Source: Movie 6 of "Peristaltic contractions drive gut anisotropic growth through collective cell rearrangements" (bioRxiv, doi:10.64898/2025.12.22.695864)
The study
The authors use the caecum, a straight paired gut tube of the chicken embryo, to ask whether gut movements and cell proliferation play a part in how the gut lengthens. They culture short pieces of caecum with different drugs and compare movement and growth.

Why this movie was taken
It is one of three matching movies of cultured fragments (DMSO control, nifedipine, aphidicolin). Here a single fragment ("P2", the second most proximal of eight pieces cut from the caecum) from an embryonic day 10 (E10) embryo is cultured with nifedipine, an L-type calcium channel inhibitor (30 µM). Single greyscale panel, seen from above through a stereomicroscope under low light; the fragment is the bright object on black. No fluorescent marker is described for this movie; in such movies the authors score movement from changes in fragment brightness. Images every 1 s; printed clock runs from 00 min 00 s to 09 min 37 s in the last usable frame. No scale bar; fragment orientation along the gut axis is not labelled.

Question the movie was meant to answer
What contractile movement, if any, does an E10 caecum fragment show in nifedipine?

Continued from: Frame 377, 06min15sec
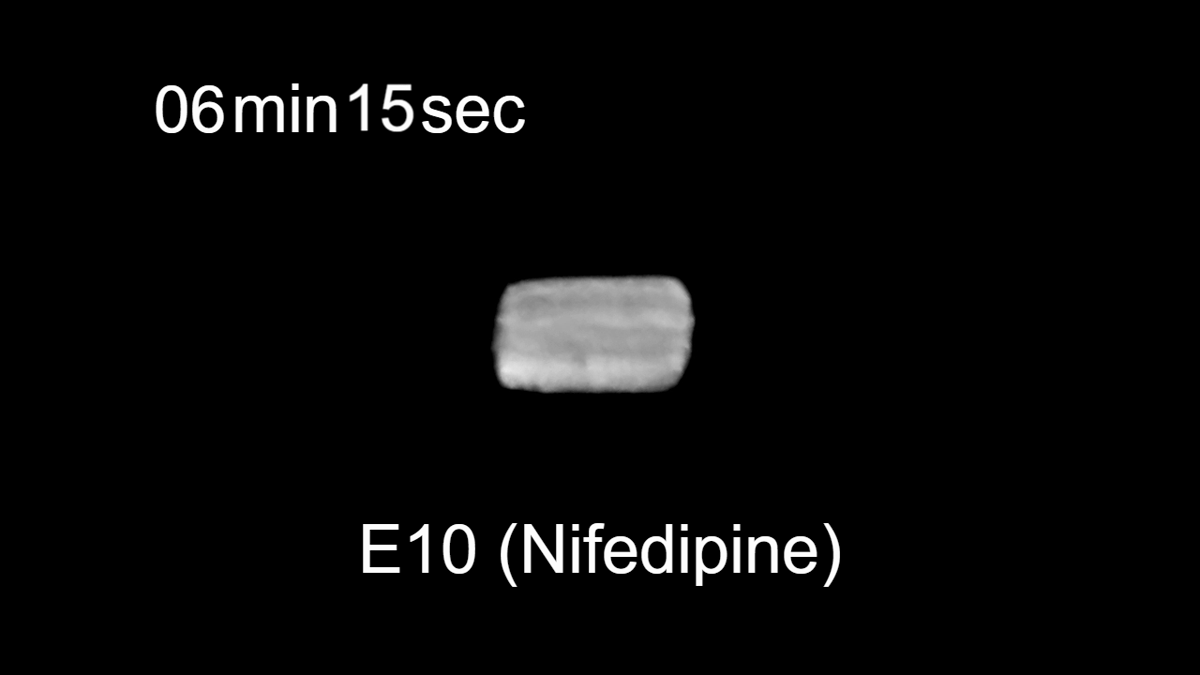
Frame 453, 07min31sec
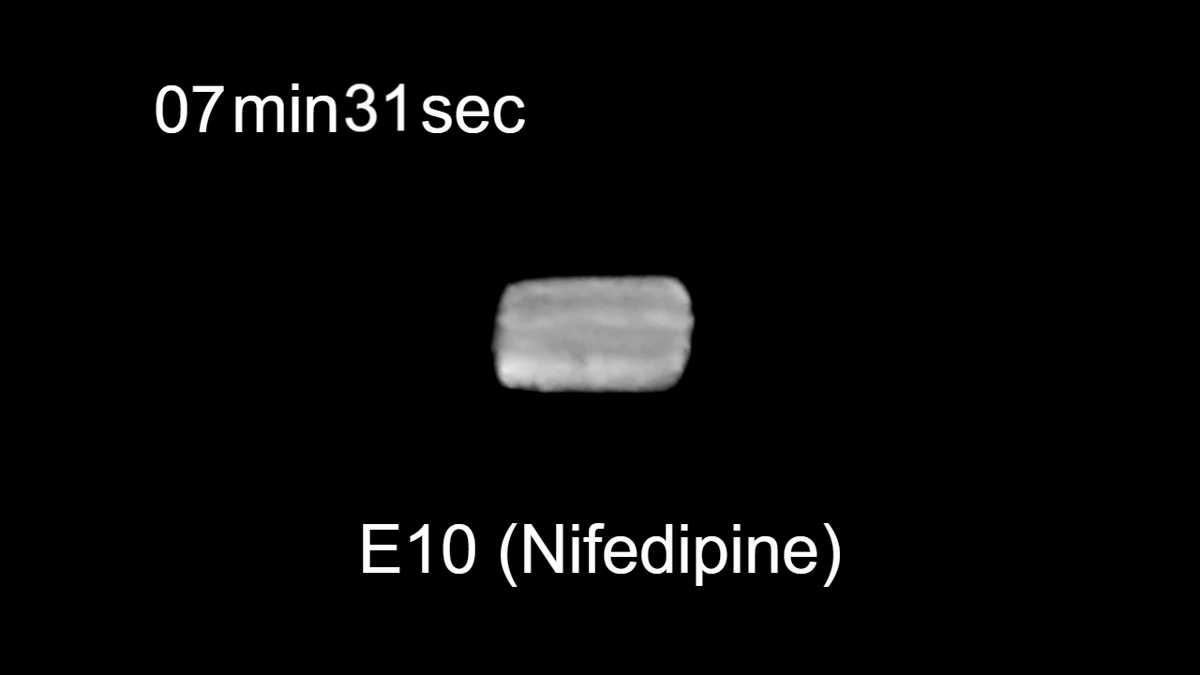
The circular muscle remains mechanically silent to 7 min 31 s. At steps of 2 seconds, no ring indents either side wall and the tube keeps its width. The surface and its notch look softer since the slight whole-piece shift, and the piece has stayed in its new position. That argues against a contraction as the shift itself, since in the matching DMSO fragment the tube is displaced during each contraction but largely returns within about a minute. A small passive slip or tilt out of focus is more likely.

The continued quiet is what blocked calcium entry would produce, though it does not identify the cause. For the tissue, it means that the mesenchyme and epithelium are not being visibly squeezed and released by muscle. If the silence lasts through culture, this fragment can help test whether such cyclic strain promotes lengthening. Nifedipine might also alter calcium signalling or proliferation in other cells, however, so a change in growth would not automatically be due to lost movement. Minutes of recording are too short to show growth itself.

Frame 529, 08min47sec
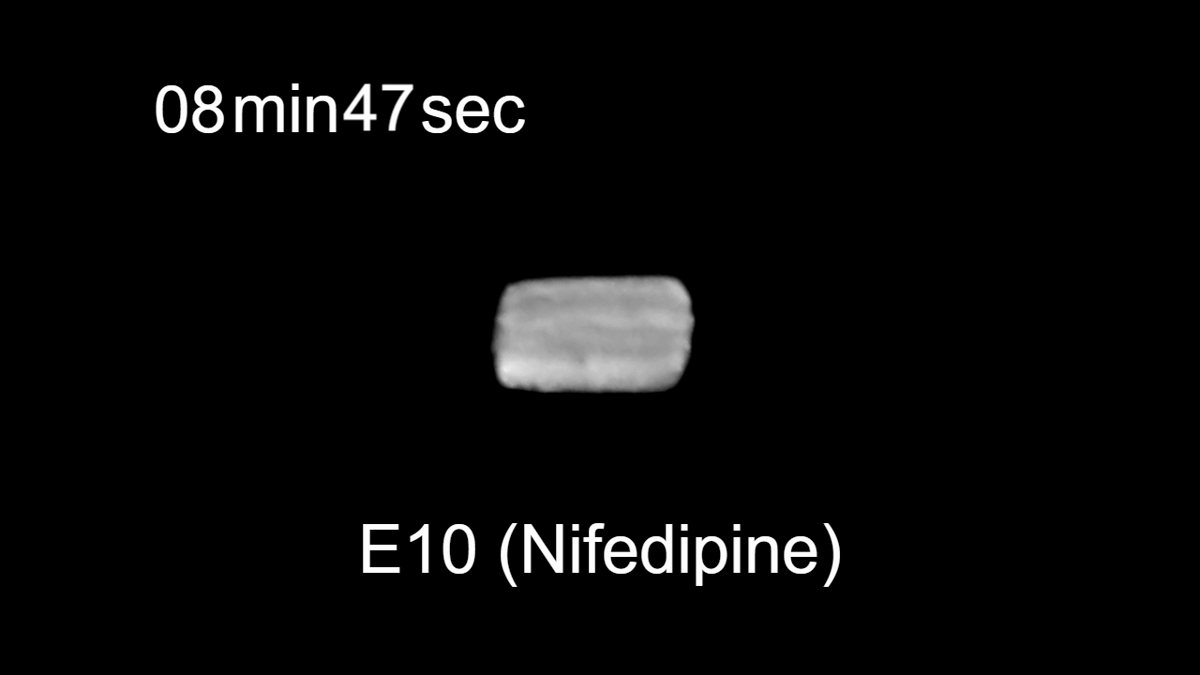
The circular muscle remains mechanically silent to 8 min 47 s: at steps of 2 seconds, no ring indents either side wall, the tube keeps its width, and the notch in the paler band stays in place. Faint contrast changes in the lengthwise bands do not travel. The muscle therefore shows no visible recovery.

A still wall could mean either that excitation is lost or that it continues without producing force. Interstitial cells of Cajal, the adult gut's pacemakers, may already be present: chick waves begin before them, but their marker c-Kit is reported in chick gut between E7 and E9 [PMC5319669]. If L-type channels also carry the regenerative calcium signal between muscle cells, nifedipine would suppress the wave itself as well as the force. Other work favours this: nifedipine abolished calcium waves in embryonic mouse gut [PMC11458798] and calcium transients in interstitial cells of chick hindgut organoids [PMC12373395]. Calcium imaging would be needed to show it here.

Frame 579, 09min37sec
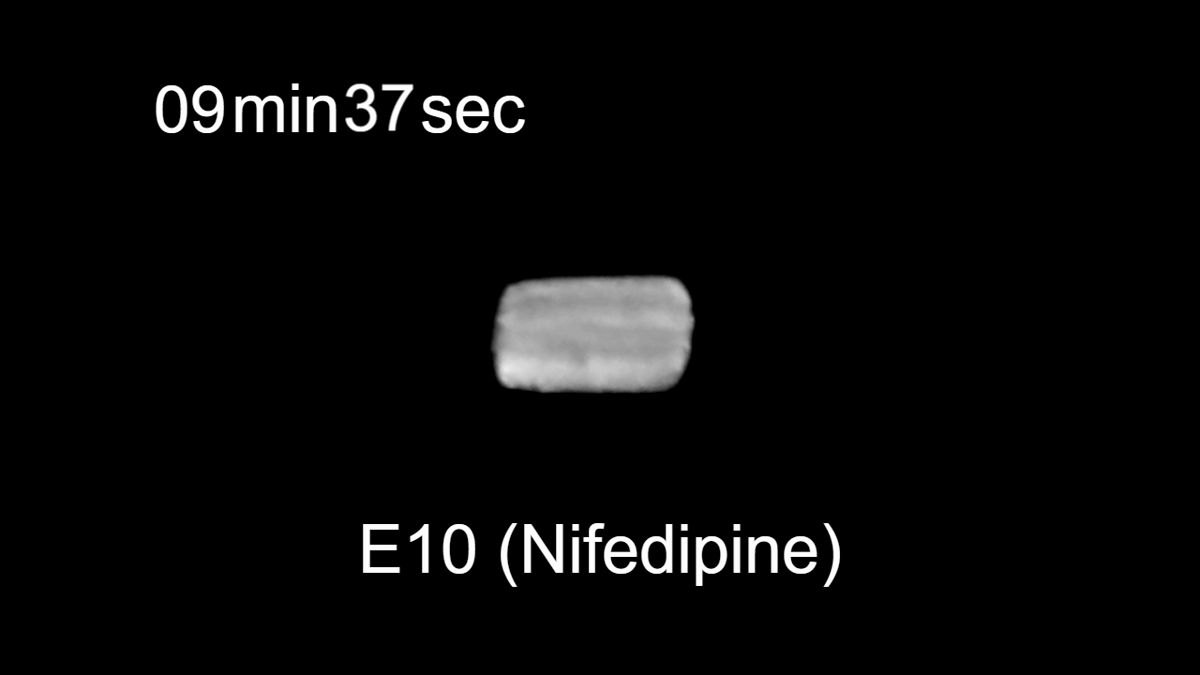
The circular muscle ends the recording as it began, mechanically silent. At steps of 2 seconds, no ring indents either side wall, the tube keeps its width, and the notch in the paler band stays put relative to the tissue around it. The two ends have crept about 0.3% further apart since the earlier whole-piece shift, evenly and without narrowing. This is far too small and slow for a contraction, and is probably settling or a change of tilt. In nifedipine, this E10 fragment therefore shows no visible contractile movement over more than nine minutes, although a very weak inner-wall twitch could have been missed.

The matching DMSO fragment supplies the rhythm to compare with. It contracts five times in ten minutes, each ring sweeping along the tube in about 6 to 8 seconds, and the aphidicolin fragment also contracts five times. Cutting and culture therefore do not by themselves silence a piece of E10 caecum.

The simplest explanation is that too little calcium enters the muscle cells to activate myosin, so passive tissue stiffness, perhaps with some steady tone, holds the tube's shape. One fragment per condition cannot exclude injury to this piece.

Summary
The embryonic caecum is an epithelial tube wrapped in mesenchyme and young circular smooth muscle. In other work on chick gut at about this age, contraction does not need nerves: L-type channels admit calcium, myosin is activated, and a ring of constriction travels along the tube. Nifedipine should block the calcium entry step, and probably the spread of excitation too, since it abolished calcium waves in embryonic mouse gut [PMC11458798].

In this fragment, the circular muscle stayed mechanically silent from 0 min 00 s to 9 min 37 s. At steps of 2 seconds, no ring indented the side walls, no constriction travelled, and width and length changed by no more than about 1%. The piece brightened evenly by about 10% in the first 11 seconds without changing shape, so this was lighting or exposure. Between 6 min 13 s and 6 min 15 s the whole piece stepped sideways by about 2% of its width, both walls moving together, and stayed displaced. Passive tissue stiffness, perhaps with steady muscle tone, probably held the shape. Growth would be too slow to see here.

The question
This E10 caecum fragment shows no visible contractile movement in nifedipine. The movie answers this clearly for wall-indenting waves. The same comparison finds five contractions in ten minutes in the matching DMSO fragment, each narrowing the wall locally by 5 to 8% for several seconds and lengthening the piece by about a tenth, and five in the aphidicolin fragment. The silence here lasts longer than any pause in either, about 2 min 45 s and 4 min. Very weak inner-wall movements cannot be excluded. The contrast supports nifedipine as the cause, because cut and cultured pieces otherwise contract, but with one fragment per condition, injury to this piece remains possible. Drug washout and more fragments would test that.

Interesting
1. The lengthwise bands persist while the muscle is silent, and similar bands are present in the contracting DMSO fragment. If they are epithelial folds or a lumen boundary, that architecture does not need ongoing waves over ten minutes. I am confident that they persist, but not of what they are. Sections or optical coherence tomography would identify them, and longer culture would show whether they last.

2. The cut ends stay rounded and neither gape nor pinch closed, and the tube does not widen. In other work, blocking calcium channels in E9 chick gut made it wider and shorter over an hour [PMC5319669]. The tissue here may have reached mechanical balance before recording, through passive matrix or actomyosin tension that does not need L-type channels. The stability is clear, but the cause is a guess. Recording from the moment of adding the drug, with and without a ROCK or myosin inhibitor, would test it.

3. The sideways step at 6 min 15 s softens the image, dims one side wall and does not reverse, whereas contracting DMSO tissue largely returns to place within about a minute. It is therefore probably a passive slip or tilt. Afterwards the ends creep apart by about 0.3% without narrowing, which may be settling or a slow change of tilt, and only guesswork could call it muscle relaxation. Imaging beside fixed beads, or in three dimensions, would separate these, and would show whether such a step affects a brightness-based movement score.

